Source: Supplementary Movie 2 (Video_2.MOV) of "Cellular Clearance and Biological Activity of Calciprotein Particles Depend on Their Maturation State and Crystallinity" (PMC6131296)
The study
Calciprotein particles (CPP) are complexes of calcium phosphate and plasma proteins such as fetuin-A. They form as small, round, amorphous primary CPP and ripen into larger, elongated, more crystalline secondary CPP. The authors inject fluorescent CPP into mice and ask how each form is removed from the blood.

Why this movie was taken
It is the recording for secondary CPP; a companion movie shows primary CPP. The exposed liver of a living, anaesthetised mouse is filmed by two-photon microscopy (40x water objective). Hoechst marks nuclei (blue). TMRE, a dye for mitochondrial membrane potential, shows liver morphology (red). Secondary CPP carry Alexa-488-labelled fetuin-A (green). Colours are matched to dyes from the methods; the frames carry no colour key. CPP (160 µg protein) were injected into the tail vein at time zero. Single panel; printed clock from 0.0 to 43.3 min, about 7 s per frame on average. Scale bar 50 µm.

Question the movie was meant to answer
After injection, where in the liver does the secondary CPP signal appear, when, and how does it change over time?

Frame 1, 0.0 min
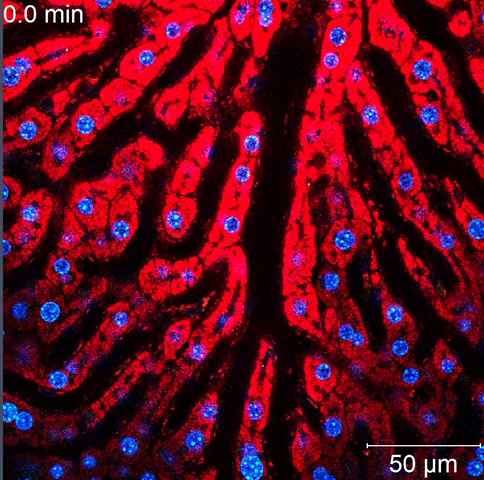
This is the living liver's blood-filtering surface. Hepatocytes stand in plates one or two cells thick, and blood percolates between them through sinusoids, the unstained dark channels, which here converge on a wider vessel, probably a central venule, though without visible flow direction a portal branch cannot be excluded. In liver generally, sinusoids are lined by fenestrated endothelial cells rich in scavenger receptors, with Kupffer cells, the resident macrophages, sitting in the lumen. Both clear particles from blood, while hepatocytes behind the fenestrae are reached mainly by small material.

The hepatocytes are perfused and energised: TMRE fills their cytoplasm, so their mitochondria hold a membrane potential, and it spares the round Hoechst-stained nuclei. TMRE is weaker toward the lower part of the field, perhaps through uneven dye delivery or imaging depth rather than sick cells. Specks of TMRE and small, faint nuclei along sinusoid edges probably belong to lining cells, but no marker separates endothelium from Kupffer cells.

The experiment asks which of these compartments captures secondary CPP, and how fast. At time zero, no clear fetuin-A signal is present in sinusoids, lining or hepatocytes, so the injected particles have not visibly arrived, and this frame serves as the baseline.

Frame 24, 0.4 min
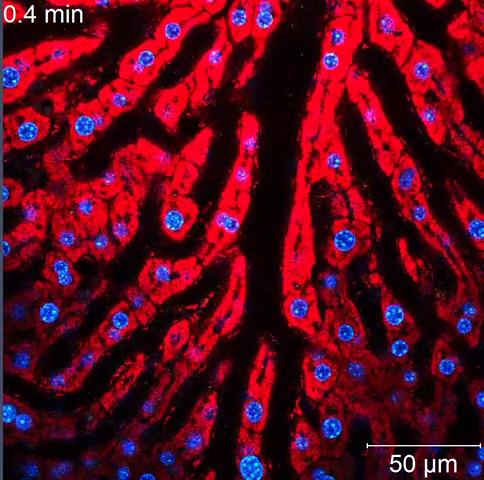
The liver has not yet visibly captured secondary CPP 0.4 min after injection. The sinusoids and the larger vessel stay almost free of fetuin-A signal, with at most a few faint specks in their lumens, barely above noise. These could be the first circulating particles, since blood from the tail vein passes through the heart and lungs and typically reaches a mouse liver within seconds to tens of seconds. No bright spot has settled on the lining, and hepatocytes show no uptake.

Hepatocytes remain energised, with TMRE still filling their cytoplasm. Some of their nuclei fade while neighbours sharpen, and plate outlines and the gaps between them change together across the field. Cells do not rearrange this way in seconds; the tissue has probably shifted a few micrometres in depth, through breathing or the injection itself, so the plane now cuts different levels of the same plates.

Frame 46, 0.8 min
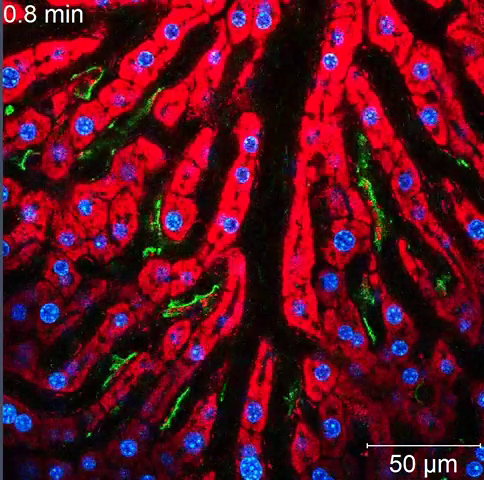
Secondary CPP have now reached the liver, and scattered cells in the sinusoids are capturing them within seconds. A thin fetuin-A haze and moving specks enter every lumen at about 0.4-0.5 min, and the first deposits appear within a few seconds of them. The deposits then brighten in place through 0.8 min, so particles are being held there while blood passes.

Capture is selective. Fetuin-A marks separate, elongated or branched patches, the longest about 30-40 µm, while most of the sinusoid wall, the wall of the larger vessel and the hepatocytes stay largely unlabelled. Several patches are bright at the rim and enclose TMRE specks, suggesting particles stuck to the surface of a cell with its own mitochondria. These are probably Kupffer cells, which in mouse liver are elongated, sit on the luminal side of the endothelium and catch passing particles with their protrusions [PMC9525399]; a few endothelial cells are possible without a marker. Rim labelling fits binding or very early uptake, not yet proven internalisation.

The patch in the upper-left sinusoid appears as the focal plane shifts, so its onset is uncertain.

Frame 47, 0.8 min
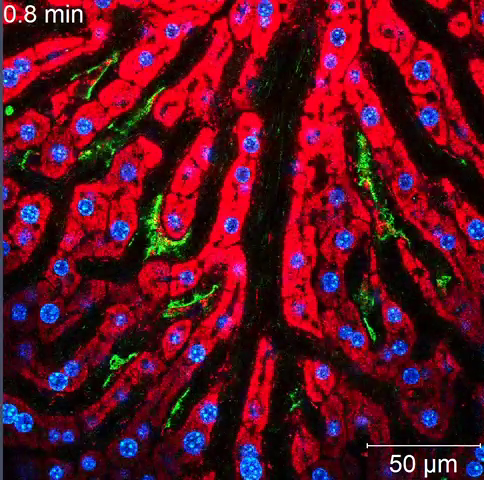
The same scattered sinusoidal cells go on holding secondary CPP, and this slightly different depth shows more of their form. The cell beside the rounded end of a hepatocyte plate, left of the large vessel, now carries a broad, branched fetuin-A patch curving around the plate. The one in the sinusoid to the right of that vessel ends in a meshwork with a thin process. Such spread, branching bodies enclosing TMRE specks strengthen the Kupffer cell reading, without proving it.

These cells probably did not grow or crawl this far in seconds: hepatocyte nuclei appear and vanish across the field at the same time, so the plane has shifted. Some added binding is possible but cannot be separated from that shift.

Faint fetuin-A streaks now run lengthwise in the large vessel, probably particles carried by flow and so not yet cleared. Its wall has no comparable deposit, and hepatocytes show no clear uptake.

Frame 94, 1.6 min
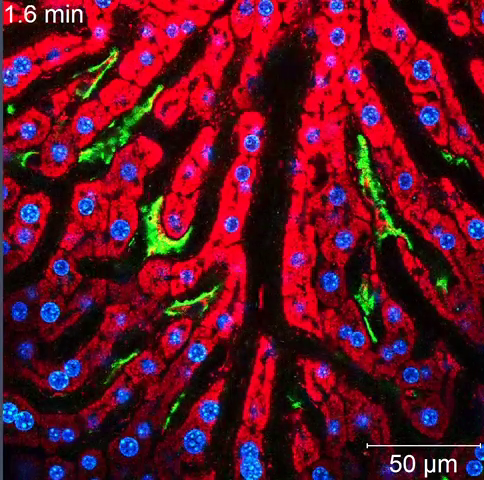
The same scattered sinusoidal cells keep loading secondary CPP, and their patchy coats are becoming nearly continuous fetuin-A signal. The cell curved around the hepatocyte plate fills from an open meshwork to a broad, bright body, mostly by about 1.3 min. The branched cell right of the large vessel fills more gradually, and the long cell in the upper-left sinusoid brightens but is still mottled. Their outlines hardly move and the neighbouring hepatocyte nuclei stay in view, so this is real accumulation, unlike the ambiguous change before. Smaller changes, such as the narrowing lower-left patch, may still reflect depth.

Blood still carries label while they load. Fetuin-A streaks in the large vessel are most numerous at about 1.0-1.3 min and only slightly fewer by 1.6 min, and a faint, even haze fills all lumens. Supply has therefore not run out.

Such rapid, concentrated loading favours Kupffer cells over the mostly unlabelled endothelium. Filled-in bodies probably mean engulfment is starting, but dense surface coating could look the same. Hepatocytes still show no clear uptake.

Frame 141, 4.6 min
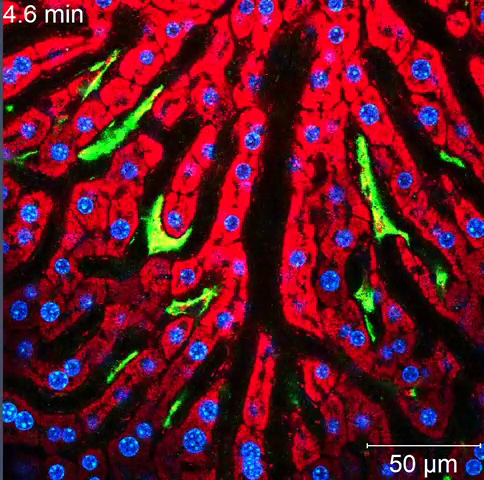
The sinusoidal cells that first caught secondary CPP keep concentrating them. The long cell in the upper-left sinusoid is still mottled at 3.3-3.8 min and becomes a nearly solid fetuin-A body only by 4.6 min. The cell curved around the hepatocyte plate loses most of its gaps and ragged fringe, and thinner profiles elsewhere become smooth rods. A brief dimming of the long cell at 1.7 min coincides with a focal shift, so it is not release.

A few slower cells join. A small TMRE-rich profile between hepatocytes, upstream of the long cell's lower end on the left, was unlabelled until about 1.6 min and gains fetuin-A at an unchanged tissue level, so capture is staggered.

Because the bodies fill while staying in place, particles are probably moving from the surface into endocytic compartments; Kupffer cells take up to 10 min to internalise captured nanospheres [PMC9525399]. Saturated signal could hide separate vesicles, so internalisation remains unproven.

Moving fetuin-A streaks in the large vessel fall to about a third, as expected if particles are being removed, while a faint haze persists in all lumens. Most of the sinusoid wall and the hepatocytes stay unlabelled, so capture still looks Kupffer-like, and hepatocytes keep their TMRE.

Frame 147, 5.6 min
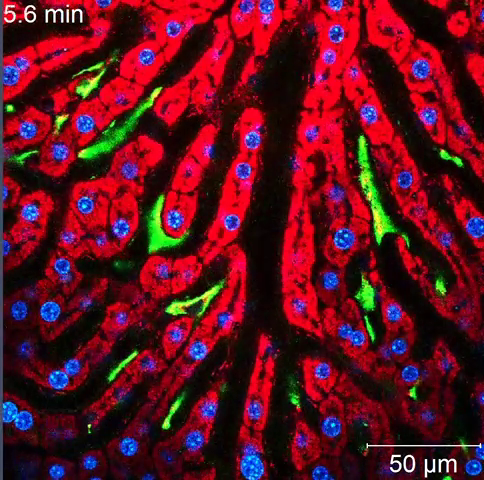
The secondary CPP stay with the cells that captured them: the fast loading phase is giving way to retention. The long cell in the upper-left sinusoid, the one curved around the hepatocyte plate and the branched one right of the large vessel keep their places and general shapes, with no sign of particles returning to the blood. Few moving fetuin-A streaks remain in the large vessel, so most capturable particles have probably gone. A faint, even haze still fills the lumens; it could be free fetuin-A or very small complexes that these cells do not take, though some scattered light cannot be excluded.

Small deposits become clearer in the upper-left and lower sinusoids, some already faint at 4.6 min. Hepatocyte nuclei and plate edges change with them, so drift in depth contributes and can also explain the slight dimming within the long cell. Some of these cells, such as the small profile left of the long cell, were already gaining label at a steady level, so slow continued loading is likely too.

Overlap with TMRE in the curved cell rises and falls between successive moments, so it does not by itself show internalisation. Hepatocytes still show no clear uptake and stay energised.

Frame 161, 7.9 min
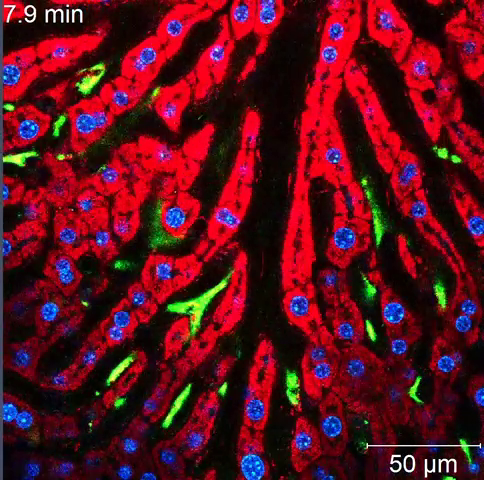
The sinusoidal cells are still holding their secondary CPP, and nothing here shows release or transfer. Until about 7.6 min the long cell in the upper-left sinusoid dims through its middle and partly recovers, while the curved cell stays bright. By 7.9 min both fade sharply, but hepatocyte nuclei and plate edges change across the field at the same moment, and other labelled cells become larger or clearer. The tissue has shifted in depth, so the plane now grazes the faded cells and cuts others more fully; the lumens gain no stream of fetuin-A.

The shift samples another level of the same sinusoids, and capture is just as selective there: separate cells are loaded, while most of the wall and the hepatocytes remain unlabelled. Below the curved cell, one now shows three arms meeting in a compact body. Such a stellate form favours a Kupffer cell, though without a marker this remains probable. The arms were probably already present out of plane rather than newly extended.

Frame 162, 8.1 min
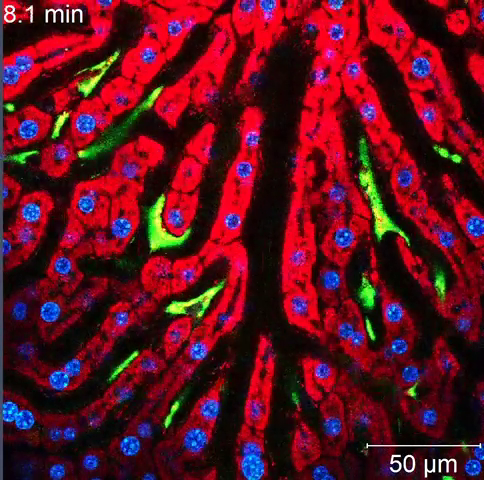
The cells that seemed to fade at 7.9 min still hold their secondary CPP, so the fade came from the depth shift, not release or degradation. Within about 0.2 min the cell curved around the hepatocyte plate regains a bright, solid fetuin-A body, and the long upper-left cell reappears at full length, still dim through its middle. Hepatocyte nuclei and plate edges change with them, while deeper or shallower deposits thin out. The lumens carry no fetuin-A stream that could have reloaded these cells so quickly.

This level also shows where the curved cell sits: a thin dark cleft separates it from the hepatocyte it wraps, as expected for a cell on the blood side, with endothelium and the space of Disse probably in between. The stellate cell now shows an unlabelled hollow about 5-8 µm wide, perhaps its nuclear region, though no clear Hoechst signal confirms this, and a gap between its arms is possible. Hepatocytes remain energised and without clear uptake.

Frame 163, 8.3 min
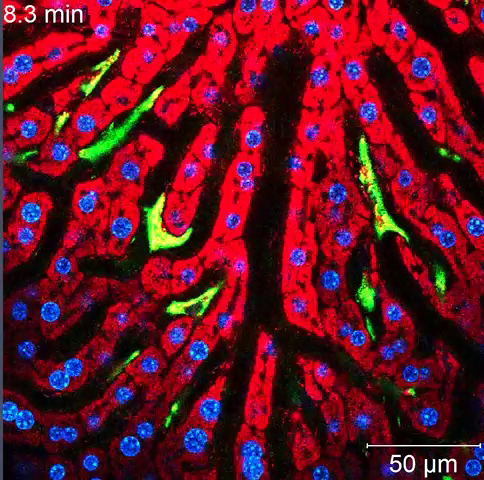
The cells that captured secondary CPP still hold their load, and the long cell in the upper-left sinusoid shows it most clearly. Its dim middle brightens within about 0.2 min to an almost continuous fetuin-A body, while its two ends and outline stay in place. Hepatocyte nuclei appear or sharpen across the field at the same moment, and the lumens gain no particle stream, so the plane has probably moved back into the cell's middle rather than the cell taking up more CPP. This strengthens the view that its earlier dimming was not loss of cargo. The middle apparently lies at a different depth from the ends, as if the cell bows within the lumen.

TMRE overlap increases in the curved cell and as specks in the branched cell right of the large vessel. This could be their own mitochondria coming into the plane, and does not locate the particles inside. Hepatocytes remain energised, without clear uptake.

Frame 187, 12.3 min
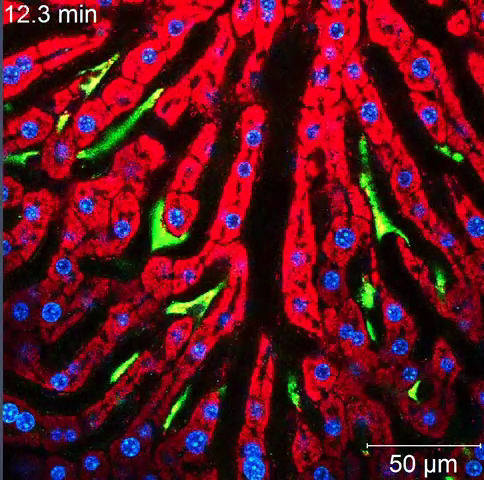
The capturing cells keep their secondary CPP for another four minutes, with no visible hand-over to their neighbours. The long upper-left cell, the curved cell and the branched cell right of the large vessel stay anchored in their sinusoids, and no fetuin-A stream appears in the lumens. The hepatocyte wrapped by the curved cell is now cut through its nucleus, yet its TMRE-filled cytoplasm shows no clear fetuin-A.

Two processes overlap. The branched cell's upper part dims, mostly after 11.6 min, while small loaded cells in the lower sinusoids become fuller, and hepatocyte nuclei change with them; drift in depth explains most of this. The curved cell, however, narrows even when compared at the same tissue level: its labelled area falls by about 15% and the hook under the plate shortens. The label may be starting to gather into the cell body, as expected once cargo is internalised, or thin edges may be losing surface-bound particles.

TMRE overlap in the curved and branched cells also falls. Drift probably accounts for much of this, but a loss of their own mitochondrial potential cannot be excluded; hepatocytes remain energised.

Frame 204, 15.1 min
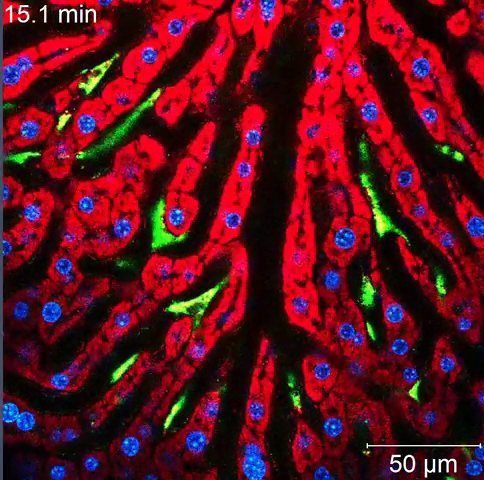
The cells that captured secondary CPP are still holding them, and the strong load stays confined to these cells. The branched cell right of the large vessel brightens along its upper part until about 13.6 min, then dims again by 15.1 min. A neighbouring hepatocyte nucleus appears and fades over the same period, so the tissue has probably drifted one way in depth and back, rather than the cell taking up and then releasing particles. The long upper-left cell is also dimmer by 15.1 min, probably for the same reason. Beneath these swings, labelled areas compared at the same level are some 4-10% smaller than at 12.3 min in several cells, so slow gathering or loss of label, or bleaching, may contribute.

TMRE overlap returns in the branched and curved cells around 13.3-13.6 min, then falls again. That makes the lasting loss of mitochondrial potential I left open at 12.3 min less likely, and depth the better explanation.

No fetuin-A stream re-enters the lumens, and hepatocytes remain energised without clear uptake, so about 15 minutes have brought no visible transfer across the sinusoid wall.

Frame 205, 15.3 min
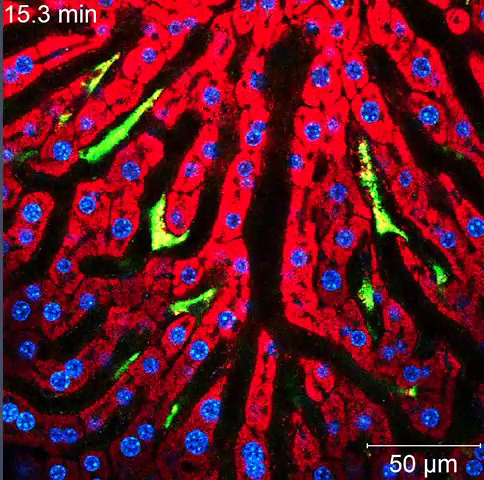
The capturing cells have not lost their secondary CPP: the long upper-left cell regains a bright, nearly solid fetuin-A body within about 0.2 min, along an unchanged outline. The branched cell right of the large vessel likewise shows its upper part as one continuous, mottled process. Many hepatocyte nuclei come into view at once, while small deposits near the right edge and in the lower sinusoids thin or vanish, so the tissue or focus has jumped in depth. The lumens carry no stream that could reload cells this fast. This makes the slow loss or bleaching I left open for the long cell at 15.1 min unlikely as the main cause.

TMRE overlap returns in the branched and curved cells, again arguing against lasting loss of their mitochondrial potential.

Left of the large vessel, hepatocytes now bridge what looked like an open gap, showing that sinusoids join and part across depth. Hepatocytes still show no clear uptake at this level.

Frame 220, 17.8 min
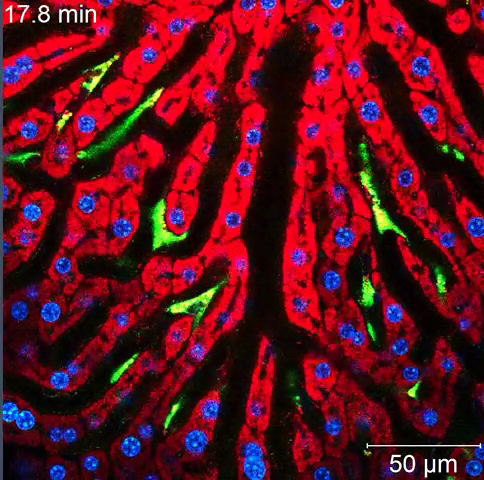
The secondary CPP stay in the cells that captured them, with no visible release into blood. Until about 17.3 min the curved cell, the long upper-left cell and the branched cell right of the large vessel vary only slightly from moment to moment. By 17.8 min the long cell dims along most of its body but keeps its outline, while loaded cells at the left and right edges and in the lower sinusoids become clearer. Many hepatocyte nuclei fade or sharpen at the same time, and the lumens carry no fetuin-A stream, so a depth shift explains this better than cargo moving between cells.

A slower trend continues underneath. At comparable tissue levels the curved and branched cells now show roughly 15-20% less labelled area than at 8-12 min, and the curved cell's hook is shorter, while their bodies stay as bright. Label is therefore probably withdrawing toward the cell body.

The stellate cell below the curved one regains its broad body and side arm from about 17.3 min. This resembles its form at 7.9 min, supporting the view that the arms persist out of plane rather than growing anew.

TMRE overlap falls in the curved cell, again probably through depth. Hepatocytes remain energised, without clear uptake.

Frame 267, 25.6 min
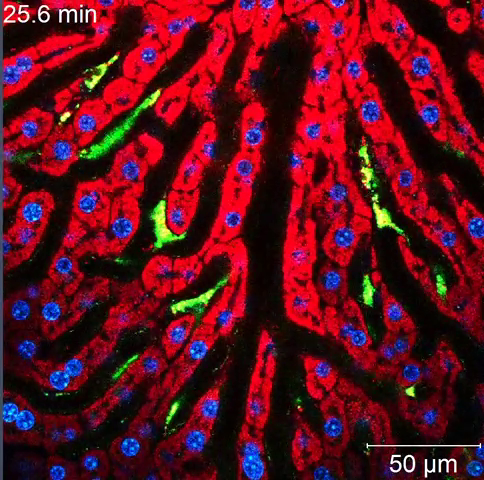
Capture has turned into consolidation: the same sinusoidal cells hold their secondary CPP, but the label inside them is gathering into fewer, coarser bodies. The branched cell right of the large vessel was one continuous, mottled process until about 20.9 min; from about 22.8 min it is split into several bright clumps, and the curved cell's hook is about half its earlier size. Several hepatocyte nuclei come into view by 25.6 min, yet these changes remain when equal tissue levels are compared, so drift alone does not explain them. Macrophages concentrating cargo in larger endosomes or lysosomes would look like this; retraction of thin processes is the alternative, and no lysosome or membrane marker decides.

Thin, beaded fetuin-A lines now build up along lower-left sinusoid edges where little was visible at 8-12 min, again at every tissue level compared. Slow uptake by the endothelial lining is likely, with slender Kupffer processes or shed label as alternatives. They remain far weaker than the cellular deposits.

The stellate cell keeps its load, though its side arm comes and goes with depth, as does TMRE overlap in the curved cell. The lumens carry no fetuin-A stream, and hepatocytes remain energised, without clear uptake.

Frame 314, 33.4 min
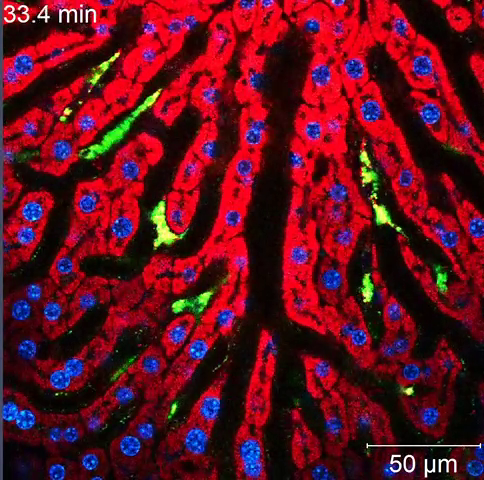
The capturing cells still hold secondary CPP, and consolidation goes on. The long upper-left cell and the upper part of the branched cell dim until about 28.3 min, then recover by 33.4 min; a hepatocyte nucleus beside the branched cell fades and returns with them, so this swing is depth. TMRE overlap in the curved and branched cells follows the same course, again arguing against lasting mitochondrial damage.

Under that swing the labelled areas of the curved, branched and small lower cells shrink by a further 12-14% at comparable levels. The branched cell stays broken into clumps, and its thin lower process, continuous at 8-15 min, is now a row of beads. Cargo gathering into larger endosomes or lysosomes is the likeliest reading. Simple bleaching fits poorly, because the remaining bodies stay bright and the stellate cell loses almost nothing.

Beaded fetuin-A along sinusoid edges spreads to more of the lower-left sinusoids and grows clearer. This strengthens the idea of slow endothelial uptake, perhaps of the small or soluble label still faintly present in blood; related small fetuin-A-mineral complexes do reach liver endothelium [PMC8116800]. No marker confirms it. Hepatocytes stay energised without clear uptake.

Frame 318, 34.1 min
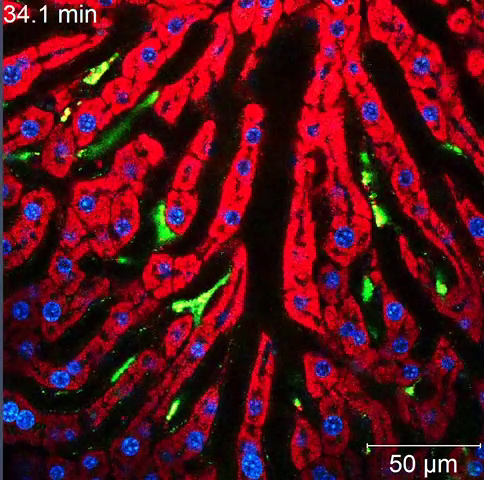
The capturing cells still hold their secondary CPP; what changes within these seconds is mainly the level at which the tissue is cut. In two steps, by about 33.6 min and again by 34.1 min, hepatocyte plates narrow and separate and their nuclei fade or sharpen across the field. Left of the large vessel, sinusoidal space opens where hepatocytes had bridged it.

The stellate cell regains three smooth arms within this interval, too fast and too closely tied to the shift to be regrowth. The long upper-left cell dims through its middle while its upper tip stays bright, consistent with a body bowed in depth. Small loaded cells at the edges and in the lower sinusoids become clearer, but no fetuin-A stream links them to the dimmer cells.

The curved cell and the small cell below the branched one look smoother and lose TMRE overlap, so part of their texture depends on level. Level does not explain everything: the branched cell remains broken into separate clumps on both sides of the shift, and the curved cell is narrower, with a shorter hook, than at a similar level early on. The slow gathering of label is therefore real. Hepatocytes remain energised, without clear uptake.

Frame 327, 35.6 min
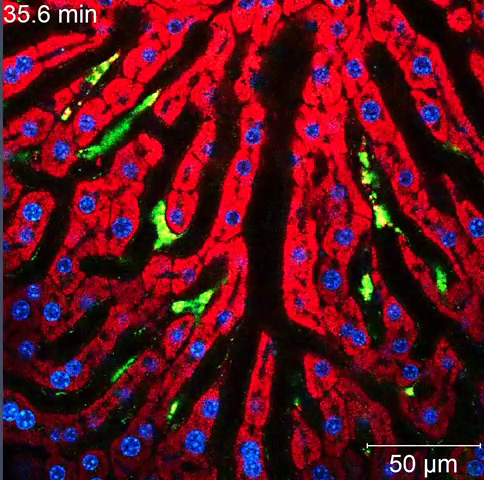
The capturing cells still hold their secondary CPP, and the tissue moves back through levels already seen. At 34.6 min hepatocytes close a gap in the plate right of the large vessel; the gap reopens partly by 34.9 min and closes again by 35.6 min, with nuclei fading and returning alongside. Plates cannot remodel and reverse this fast, so this is movement in depth. The long upper-left cell brightens along most of its body and the stellate cell loses its tapering arm, while edge deposits dim, with no fetuin-A stream between them.

The branched cell stays broken into clumps through all these levels, which argues that its fragmentation belongs to the cell and not to the plane. TMRE overlap and finer lumpiness in the curved and stellate cells do return with the shift, so they depend more on level.

The short beaded line beside the branched cell lies where its thin process ran continuously at 8-15 min. Label in that process has probably gathered into beads, or the process has thinned; shed particles are less likely. Beads along other sinusoid edges persist. Hepatocytes remain energised, without clear uptake.

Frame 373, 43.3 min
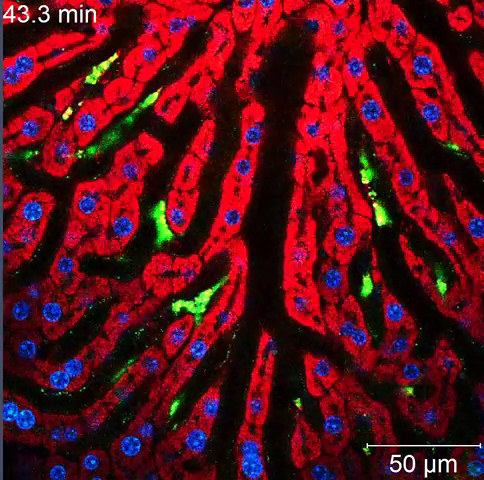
The liver ends the recording with its secondary CPP still held by the scattered sinusoidal cells that caught most of them in the first minutes, but consolidated. No fetuin-A stream re-enters the blood, although a faint haze remains in the lumens, and hepatocytes stay energised without clear uptake.

At comparable tissue levels the curved, branched, long and small lower cells now carry label over only about 50-65% of the area they had at 8-12 min. The curved cell's hook is almost gone, and the branched cell is a chain of bright clumps without its thin process. The stellate cell has lost little. Depth still moves the picture, as when a gap reopens in the hepatocyte plate and TMRE overlap falls in the curved cell, but it does not account for this trend. Gathering of cargo into compact compartments, with some degradation or loss, is likelier than bleaching alone, since the remaining bodies are as bright as before.

Beaded fetuin-A along sinusoid edges is now several times more abundant than at 8-12 min. Slow, minor uptake by endothelium is probable, but no marker shows it. Rapid, selective capture followed by compaction fits Kupffer cells, though their identity and the cargo's internalisation remain unproven here.

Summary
The liver filters blood through sinusoids between hepatocyte plates. At 0.0 min the TMRE-filled hepatocytes were energised and no fetuin-A signal was clear. Label entered the lumens at about 0.4-0.5 min, and by 0.8 min scattered sinusoidal cells held patches of secondary CPP. These filled in over the next minutes and peaked at about 4-6 min, a few cells loading later than the rest. Moving particles in the large vessel were most numerous near 1.0-1.3 min and almost gone by about 8-10 min, though a faint lumen haze persisted. From about 8 min the captured label consolidated: at equal tissue levels most large deposits shrank to about 50-65% of their area, lost thin arms and broke into bright clumps, while the stellate cell changed little. From about 15-20 min, beaded fetuin-A slowly accumulated along sinusoid walls. Many quick brightness swings, as at 7.9-8.3 min, were depth shifts. The sites and shapes fit Kupffer cells, which other work reports clear secondary CPP [PMC8116800], but no marker identifies them here.

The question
Secondary CPP appear in scattered sinusoidal cells, first at about 0.5 min, clearly by 0.8 min, most strongly at 4-6 min, and remain to 43.3 min in smaller, clumped bodies. The rest of the wall is nearly free early and gains weak specks late. Hepatocytes show no clear uptake; a very slight late rise in their background could be instrumental or autofluorescence. Compare 0.0, 0.8, 1.6, 4.6, 8.3, 25.6 and 43.3 min. The movie answers place and timing well, and later change only when levels are matched, because the tissue drifts and the signal saturates. Cell identity, internalisation, degradation and the mineral's fate are not shown. In the companion movie primary CPP also mark scattered elongated cells, but those deposits break into specks and fade further (labelled area down about 80% from its peak against about 45% here), with a stronger lumen haze.

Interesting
First, the curved cell loses its hook and the branched cell breaks into clumps, while the remaining bodies stay bright. Loaded macrophages might concentrate cargo in lysosomes or retract processes. Confidence that it happened is high, in the cause low to moderate. Volume stacks with a membrane reporter and a lysosome dye would test this.

Second, static wall specks rise several-fold between 8-12 min and the end, at every level compared. They could be slow endothelial uptake of small or soluble label, thin macrophage processes or shed label. Confidence is high for the increase, low for its cause. Endothelial and Kupffer markers, plus macrophage depletion, would separate these.

Third, the upper-left deposit spans about 50 µm, with a bright, TMRE-overlapping tip and a smoother, TMRE-poor body that fades and swings with depth. It could be two adjoining cells, or one cell bowed in depth. Confidence is low; three-dimensional imaging with membrane or multicolour Kupffer cell labelling would decide.

